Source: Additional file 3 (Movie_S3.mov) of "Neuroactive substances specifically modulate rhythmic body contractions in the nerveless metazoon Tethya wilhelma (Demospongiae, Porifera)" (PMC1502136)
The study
The authors work on Tethya wilhelma, a small marine sponge without nerves or muscles, known from earlier work to contract and expand its body repeatedly by itself. They add substances that act on signalling in animals with nervous systems to the seawater around intact sponges, and follow the body by time-lapse imaging, measuring its projected area.

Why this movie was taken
It is one of the caffeine experiments. One whole sponge is filmed in a 250 ml aerated seawater reactor, with caffeine injected into the circulating water (not directly at the sponge) to 515 µM, and later washed out with fresh seawater. A label in the movie marks the caffeine period. Single greyscale view under flash light, no dyes or markers: the sponge is whitish on a black background. The printed clock runs from 0 to 1458 min, about 3 min per frame; playback is about 2300-fold. Scale bar 5 mm. Shifts in perspective come from accidental slight camera movements.

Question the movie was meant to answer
Does the sponge's body size, shape or movement differ between the periods before, during and after caffeine, and if so, how, when and in which parts of the body?

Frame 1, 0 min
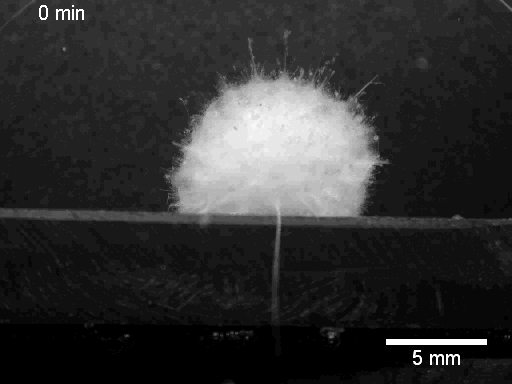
A whole *Tethya wilhelma* sits on its support with no caffeine label showing, so this is the untreated baseline. The body is a dome about 10 mm wide and 7 mm high. In sponges like this, flagellated choanocytes draw seawater through small surface pores into internal canals and chambers, and it leaves through an osculum, which I cannot identify here. Siliceous spicules stiffen the tissue; the fringe over the dome is probably projecting spicule bundles and fine tissue extensions, some knobbed at the tip and perhaps carrying buds. A long thread running from the base down the support is probably a body extension of the kind this species uses for attachment and creeping.

With no muscle, the sponge is thought to contract through its pinacocytes, the flat cells covering the surface and lining the canals, squeezing water out; the canals then refill as it expands. With no nerves, coordination must travel by chemical or other cell-to-cell signals. Caffeine probes this: in other animals it releases stored calcium, inhibits phosphodiesterases and blocks adenosine receptors, though its target here is uncertain.

The broad, full outline suggests an expanded or nearly expanded body, but one frame cannot show its phase; later frames must supply that reference.

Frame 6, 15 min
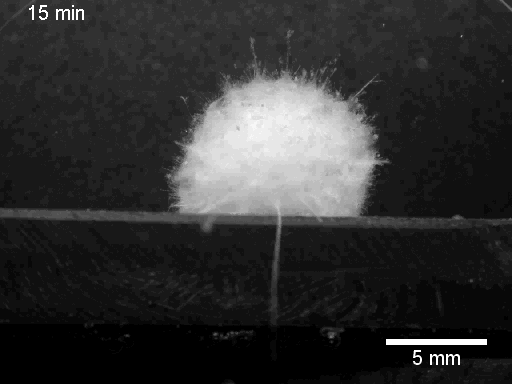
The sponge holds its body volume nearly steady through these 15 min of untreated baseline: the dome keeps its width and height, with any drawing-in of the upper flank too slight to call a contraction. The pinacocytes are therefore probably not shortening together on a large scale, and the canals probably stay mostly water-filled, although pumping itself cannot be seen.

The clearest activity is at the base, where a short, knobbed body extension lowers its tip past the edge of the support by roughly 0.4 to 0.5 mm, mostly after 9 min. In this species such extensions carry cells and spicules outward and can serve attachment, creeping or budding. This one may be lengthening by cell movement along its axis, but for so fast an advance, sagging or stretching under gravity and current is also possible. The long thread's free lower part only sways, probably in the circulating water, so its movement is not evidence of contraction.

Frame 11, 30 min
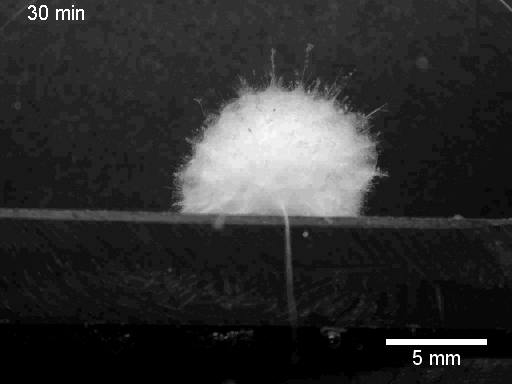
The sponge has begun to contract, still without caffeine, so this is probably one of its spontaneous cycles. Surface pinacocytes, and probably those lining the canals, are likely shortening and expelling water. Dome height falls from about 7 to 6.4 mm, mostly after 21 min and still falling at 30 min, while the base narrows only slightly.

The shortening is uneven: the crown sinks and leans toward one side, carrying its extensions about 1 mm sideways, and the opposite upper flank draws in. The support stays put, so the camera did not move. Surface marks shift together, so part of this is tilting of the whole dome, perhaps because one flank pulls harder or its basal attachment yields. A single view cannot separate these.

The knobbed basal extension lowers further until about 18–21 min, then draws back and sideways with the body. That weakens my earlier suggestion of active lengthening; body movement probably contributed.

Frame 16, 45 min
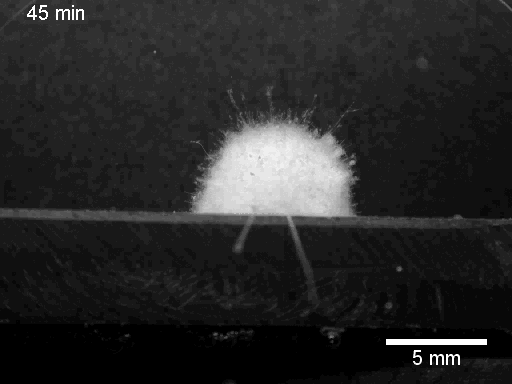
The sponge drives its spontaneous contraction to a near-minimum, still without caffeine. From 30 to 45 min, the dome drops from about 6.4 to 4.6 mm and its width shrinks from about 10 to 8 mm, cutting projected area by roughly 40%. Shortening is fastest at about 36–42 min, then nearly stops. Since both flanks draw in along with the crown, pinacocytes are probably contracting throughout the body, emptying the canals and packing the spicule-filled tissue more tightly; small knobs stand out along one flank as the surface pulls in.

The crown's lean reverses after 39 min: its extensions swing back by over 2 mm while keeping much of their length, so the body tilts and carries them. The earlier lean was therefore transient, perhaps from unequal pull or slipping attachment.

The knobbed basal extension drops further, to about 2 mm below the support by 39 min, as the base recedes. The long thread's visible part shortens by about 3 mm; it may itself contract, or be drawn in by the body.

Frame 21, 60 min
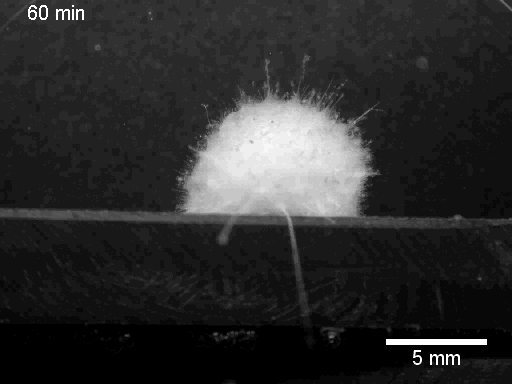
The sponge has turned from contraction to re-expansion with still no caffeine label, which supports a spontaneous cycle. Between 45 and 60 min the dome rises from about 4.6 to 5.9 mm and widens from about 8 to 9.3 mm; its projected area grows by nearly half, making good about half of what it lost. Its pinacocytes are probably relaxing while the canals refill. In this species early expansion is thought to come from elastic energy released by the extracellular matrix, with choanocyte pumping inflating the canals later (PMC4237394). Refilling is steady and slower than the fastest phase of contraction, and the flank knobs sink back as the surface fills out.

The body also tilts: crown extensions swing back by nearly 2 mm, and marks on the front rise more than the crown, exposing the paler-packed lower face and the roots of both basal extensions. Swelling beneath that face could contribute.

The knobbed extension lowers until 51 min, then rises with the body. The long thread instead lengthens by about 3 mm after 51 min, even as its root rises, so it probably shortens and relaxes itself rather than only being pulled.

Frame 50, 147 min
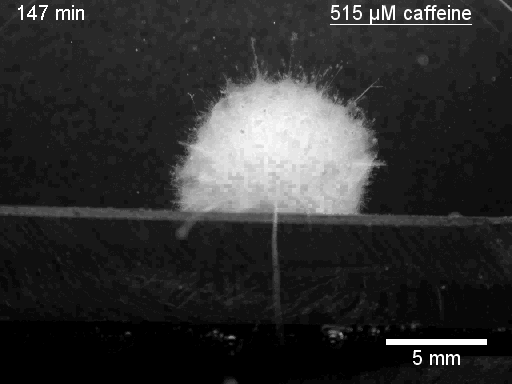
The sponge runs a second complete contraction cycle before caffeine, so rhythmic contraction is its baseline behaviour. It expands further until about 87 min (roughly 6.8 mm high, 10 mm wide), then sinks, slowly at first. Shrinkage is fastest from 102 to 111 min, when height falls from about 6.1 to 4.8 mm and width from 9.3 to 8 mm. The contraction costs about 43% of projected area, slightly less than the first one's nearly 50%. The minima, at 45 and 111 min, lie about 65 min apart. A slow start followed by rapid shrinkage would fit a contraction signal spreading through the pinacocytes and recruiting them, though no travelling front is visible.

The knobbed extension swings up over the lower face and out past the flank by 108 min, then drops below the support. The long thread hangs long at 108 min. It then leans and curls, with about 1 mm less visible by 117 min, so any shortening is weaker than in the first cycle and foreshortening could explain it.

Caffeine is labelled from 147 min. The body had already regained nearly all of its previous maximum, about 6.8 by 9.9 mm, so this refilling began untreated and no caffeine effect can yet be read.

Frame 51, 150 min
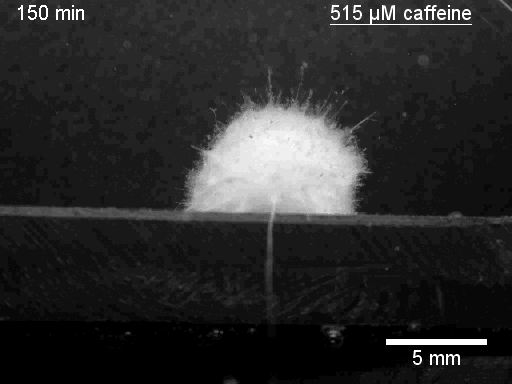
The sponge contracts again abruptly, possibly in response to caffeine. In 3 min the dome falls by about 1.3 mm and narrows from about 9.9 to 8.8 mm, losing nearly 30% of its projected area. Baseline contractions began with slow sinking and never lost more than about 11% of the expanded area in 3 min. This one starts only about 36–39 min after the last minimum, against a cycle of about 65 min, and cuts short an expansion that was nearly complete. Both flanks and the crown draw in, so pinacocytes are probably shortening throughout the body. Caffeine carried in by the pumped water could reach many of them almost together and perhaps raise their calcium; in another sponge, releasing internal calcium stores drives contraction (PMC9287330).

Disturbance from the injection is another possible trigger. In this study's other movies a sponge also contracts at once when glycine is added, whereas nicotine added during refilling does not interrupt it.

The body also tilts, exposing more of the long thread's root and adding to the apparent height loss. The knobbed extension swings up and arches across the lower face, much as it did early in the second untreated contraction. The long thread has not clearly shortened, so the main body responds first.

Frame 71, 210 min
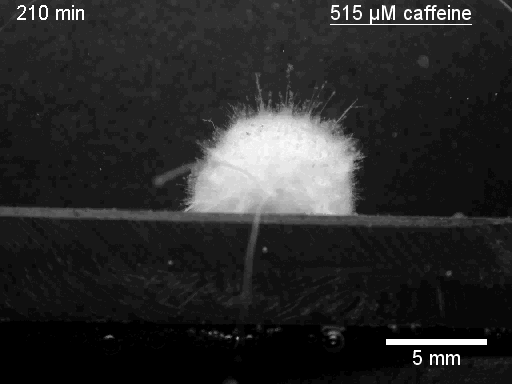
The sponge finishes its caffeine-period contraction but then fails to refill completely, and begins making small, quick contractions. The dome bottoms out near 156 min at about the size of the untreated minima and partly recovers by 171 min, to roughly 70% of its largest untreated area. In baseline it regained nearly full size within 30–40 min. Instead its size stalls until 186 min, then dips by about 12% to 192 min, recovers, and dips again by about 10% between 204 and 207 min. The pinacocytes thus probably keep some residual tension and contract again, only 15 min apart, before the canals can refill. Prolonged calcium signalling under caffeine would fit; weaker pumping could slow refilling but would not by itself explain the sudden dips.

The body keeps rocking. When its lower face rolls up and exposes the thread roots, the knobbed extension rises, at 210 min arching beyond the flank; when that face rolls down, it hangs below the support. It is probably a stiff, spicule-supported lever. The long thread shows no sustained shortening.

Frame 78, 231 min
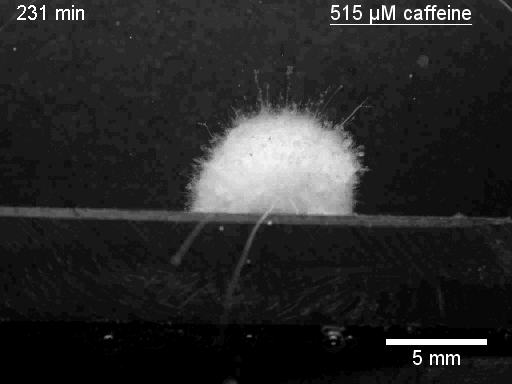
The sponge stays partly contracted under caffeine, making a small, incomplete relaxation followed by another shallow contraction. The dome rises from about 5.0 to 5.3 mm by 222 min, sinks to about 4.9 mm by 228 min and ends near its starting size. The width changes little, around 8 mm. Its pinacocytes probably retain tension and relax only briefly, leaving the canals short of full refilling, unlike either baseline cycle. Prolonged calcium signalling remains a guess, and weaker pumping would look similar.

The lower face rolls down slightly: the long thread's root and surface marks descend by about 0.5 mm. The knobbed extension, however, swings down much further, its tip dropping nearly 4 mm overall, first quickly and then with some rebound. This weakens my stiff-lever explanation: the extension or its root must also bend, whether by local contraction, sagging or current. The long thread sways without sustained shortening.

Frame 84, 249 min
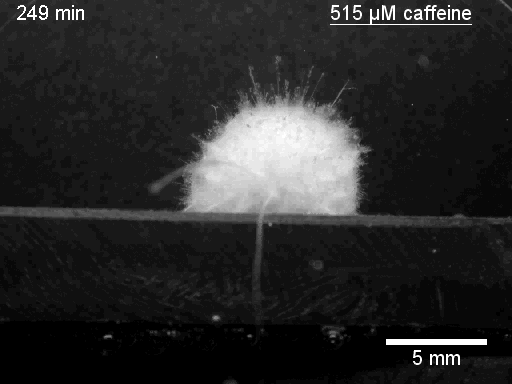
The sponge makes another incomplete relaxation under caffeine, a little further than the previous ones. The dome rises by about 0.5 mm and widens from about 8.4 to 8.75 mm, adding nearly 20% to its projected area. That only matches its best recovery since caffeine and is still a quarter or more below its largest untreated size. Its pinacocytes probably ease for longer this time, so the canals refill somewhat while residual tension persists.

Much of the movement is rolling. After 237 min, surface marks on the front climb by more than 1 mm, far more than the crown, and the lower face turns up to expose the long thread's root. Uneven tension across the body or slipping of its attachment could drive this.

The knobbed extension dips slightly until 234–237 min, then its tip rises more than 4 mm, mostly from 240 to 246 min, and arches across the flank. Because this again accompanies the roll-up, rotation at its root probably drives it, with bending adding to the swing. The long thread first leans, then hangs nearly straight without clear shortening.

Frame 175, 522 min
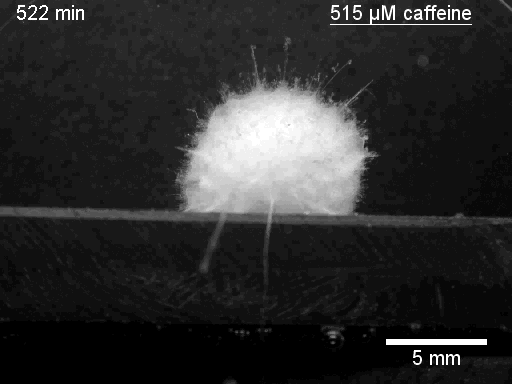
The sponge passes from its restless, half-contracted state back to a regular cycle under caffeine, and gradually loosens. Its resting area climbs in steps from about 45 mm² at 264 min to 49 mm² at 369 min and then stays near 48 mm², roughly 15% below the untreated maximum. Its pinacocytes have probably given up part of their residual tension, letting the canals refill further. Desensitised calcium release could explain this, as could recovered pumping.

Contractions recur about every 50 min, with minima near 279, 330, 381, 438 and 477 min, faster than the untreated interval of about 65 min. They cost about 25%, 19%, 34%, 12% and 18% of projected area. The deepest, from 369 to 381 min, shrinks as fast as an untreated contraction and ends nearly as small. The contractile machinery and its coordination therefore work strongly under prolonged caffeine; depth varies from cycle to cycle and is shallower in the last two.

As the body rolls, the knobbed extension swings between hanging below the support and arching past the flank. It hangs about 6 mm long near 480 min. The long thread swings and varies in visible length, so shortening is unproven.

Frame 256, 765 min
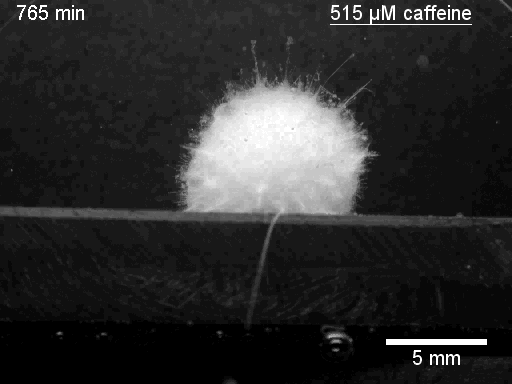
The sponge keeps a partly relaxed size under caffeine, with shallow contractions, while its knobbed extension is drawn in. At 765 min its projected area is almost unchanged from 522 min, still about 15% below the untreated maximum. The loosening has therefore levelled off, so the pinacocytes probably keep some tension, or pumping stays too weak for full refilling.

Contractions near 546, 591, 654 and 744 min cost only about 8–14% of projected area and come at irregular intervals of roughly 45–90 min. The last starts after 720 min, and two surface marks draw closer together, supporting shortening of the surface itself, though rolling also shifts them and may foreshorten the gap. The size recovers by 765 min. Pinacocytes can thus still shorten together, but probably less far.

The knobbed extension shortens step by step: about 3 mm remain near 585 min and just over 1 mm by 744 min, with its root in view on the lower face both times. It keeps its knob and ends as a small stub on that face, so it was retracted rather than shed. Withdrawal of its cells along the spicule bundle is a likely means, but cannot be seen. The long thread still hangs several millimetres.

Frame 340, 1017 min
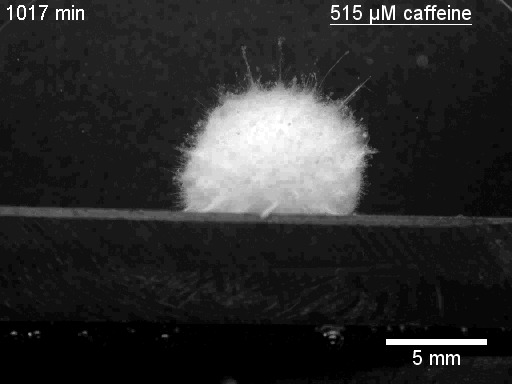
The sponge draws in its long thread while the body holds its partly relaxed state under caffeine. From about 780 min the thread shortens steadily: it hangs nearly 5 mm below the support at first, about 3.5 mm by 830 min, 2.3 mm by 875 min and about 1 mm by 912 min. It keeps its root and a blunt tip, becoming a short, stout stub, so it was retracted, not broken off. Swinging cannot explain a loss that continues for more than two hours. Its cells are probably withdrawing along it toward the body, at roughly 2 mm per hour, although contraction of its tissue is also possible. The stub then shrinks further, partly by foreshortening as the root turns.

At 1017 min the body has essentially its size at 765 min, so pinacocyte tension and canal refilling have probably reached a steady balance, with no return to the untreated maximum. Contractions continue near 795, 858, 918 and 981 min and vary widely, costing about 12%, 6%, 19% and 6% of projected area. In the last, two surface marks draw closer and the crown tips sideways. Pinacocytes therefore still shorten together, but how far they go differs from one event to the next.

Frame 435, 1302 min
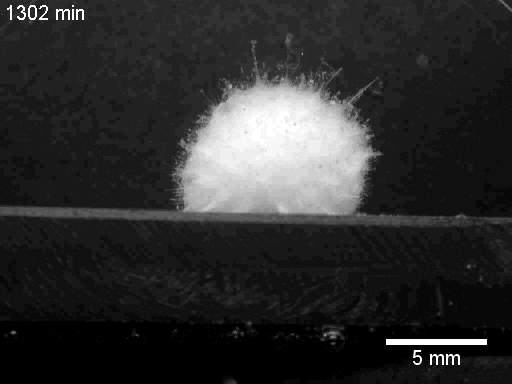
The sponge still contracts weakly through the end of caffeine and just after its withdrawal. Under caffeine it makes contractions near 1038 and 1098 min of about 13% of projected area, then barely dips, by about 5%, near 1149 and 1209 min. The label is last shown at 1215 min. The first clear contraction afterwards ends at 1263–1266 min: the two surface marks draw closer, and the dome narrows by about 0.8 mm while losing little height. It costs about 15% of projected area, against 43–48% before caffeine. One upper flank flattens most and recovers later than the crown, so pinacocyte shortening is probably uneven, although tilting may contribute.

Refilling then goes further than at any time under caffeine. At 1302 min the projected area is about 6% larger than at 1017 min and only 7–8% below the untreated maximum. Pinacocyte tension is probably easing as caffeine leaves, while contraction depth has not yet recovered. Leftover caffeine, lasting changes in calcium handling or fatigue could explain the weak contraction.

The stub of the long thread is drawn up to a spot at the base, through further retraction or foreshortening. The crown fringe looks more knobbed and tufted, perhaps from growing extensions, though trapped material is possible.

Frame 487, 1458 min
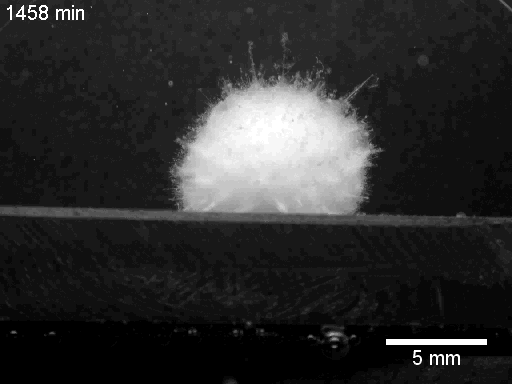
The sponge contracts twice, more strongly than it did late under caffeine, so its contractility is probably recovering after washout. The first contraction begins after 1308 min and bottoms near 1332 min, costing nearly 30% of projected area; at its steepest it loses about 9% in 3 min, close to the untreated speed. The crown sinks and the whole body draws in. The second starts near 1383 min and bottoms near 1410 min, costing about 25%. It begins unevenly: by 1398 min one flank has flattened into a slope while the crown shifts to the other side, then the crown swings back as the opposite flank draws in. Pinacocytes therefore probably shorten together in the first event, and unevenly before recruiting the rest in the second, although tilting contributes. Late caffeine contractions cost about 5–19% and untreated ones 43–48%, so recovery of depth is partial.

Refilling is nearly done about 30 min after each minimum. The final projected area is about 6% below the untreated maximum and equals the size reached just before caffeine. Resting size thus seems recovered sooner than contraction depth. Perhaps the pinacocytes relax again while their activation is still weak. The minima lie roughly 65–80 min apart from 1266 min on, near the untreated rhythm, but two intervals are few.

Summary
*Tethya wilhelma* contracts without muscle or nerves, probably by shortening its pinacocytes and squeezing water from its canals, which then refill. Before caffeine, the sponge ran two deep cycles with minima at 45 and 111 min, costing 48% and 43% of projected area and followed by almost full expansion. Caffeine was labelled from 147 to 1215 min. A fast, whole-body contraction began at 147–150 min and bottomed near 156 min. The sponge then stayed partly contracted until about 250 min, with small, quick contractions. From about 265 to 480 min it contracted about every 50 min by 12–34%, while loosening to about 85% of its largest untreated area. It held near that size with shallower, irregular contractions of about 5–19%. Meanwhile it retracted its knobbed extension (about 500–745 min) and then its long thread (about 780–912 min). After washout, contractions cost 15%, 29% and 25%, and the outline returned to its size just before caffeine, 6% below the maximum. Prolonged calcium signalling could explain the retained tension, but neither calcium nor water flow was measured.

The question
The movie answers partly. Body size and movement clearly differ between periods: deep, regular cycles before (0–147 min); an abrupt contraction (147–156 min); incomplete expansion with frequent small contractions (about 170–250 min); faster cycles of variable depth (265–480 min); then a reduced body with shallow, irregular contractions (to 1215 min). Crown, flanks and front surface all take part, often unevenly, with rolling. After washout, resting size recovers first, intervals return to roughly 65–80 min, and depth recovers only partly. The study's other caffeine movie shows another sponge contracting within minutes and staying well below full size until washout, so the long partial contraction repeats. An abrupt contraction also follows glycine in another movie, but nicotine added during refilling does not interrupt it, so injection alone is not enough, though it is not excluded as a contributor. One sponge, few baseline cycles and a single tilting view cannot establish the cellular mechanism.

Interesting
1. Contraction rhythm, depth and resting size may be separately controlled. Under caffeine the rhythm quickened to about 50 min while resting size rose, and at 381 min one contraction was nearly as deep in outline as an untreated one; after washout, size recovered before depth. Moderate confidence, because tilt affects projected area. Test: measure volume in 3D in many sponges, with calcium imaging and outflow measurements.

2. Two body extensions were retracted one after the other under caffeine, the long thread at roughly 2 mm per hour, both ending as stubs with root and tip still visible. The retraction is certain; a link to caffeine is not, since sponges may also retract extensions spontaneously. The thread also shortened reversibly in the first untreated contraction. Test: film extensions from two angles for a day with and without caffeine, tracking labelled cells.

3. The body rocks and rolls, swinging its knobbed extension by millimetres. Uneven pinacocyte tension or changing attachment could cause this and might aid creeping. The motion is certain, its cause is not. Test: track surface particles in 3D while imaging the base through glass.

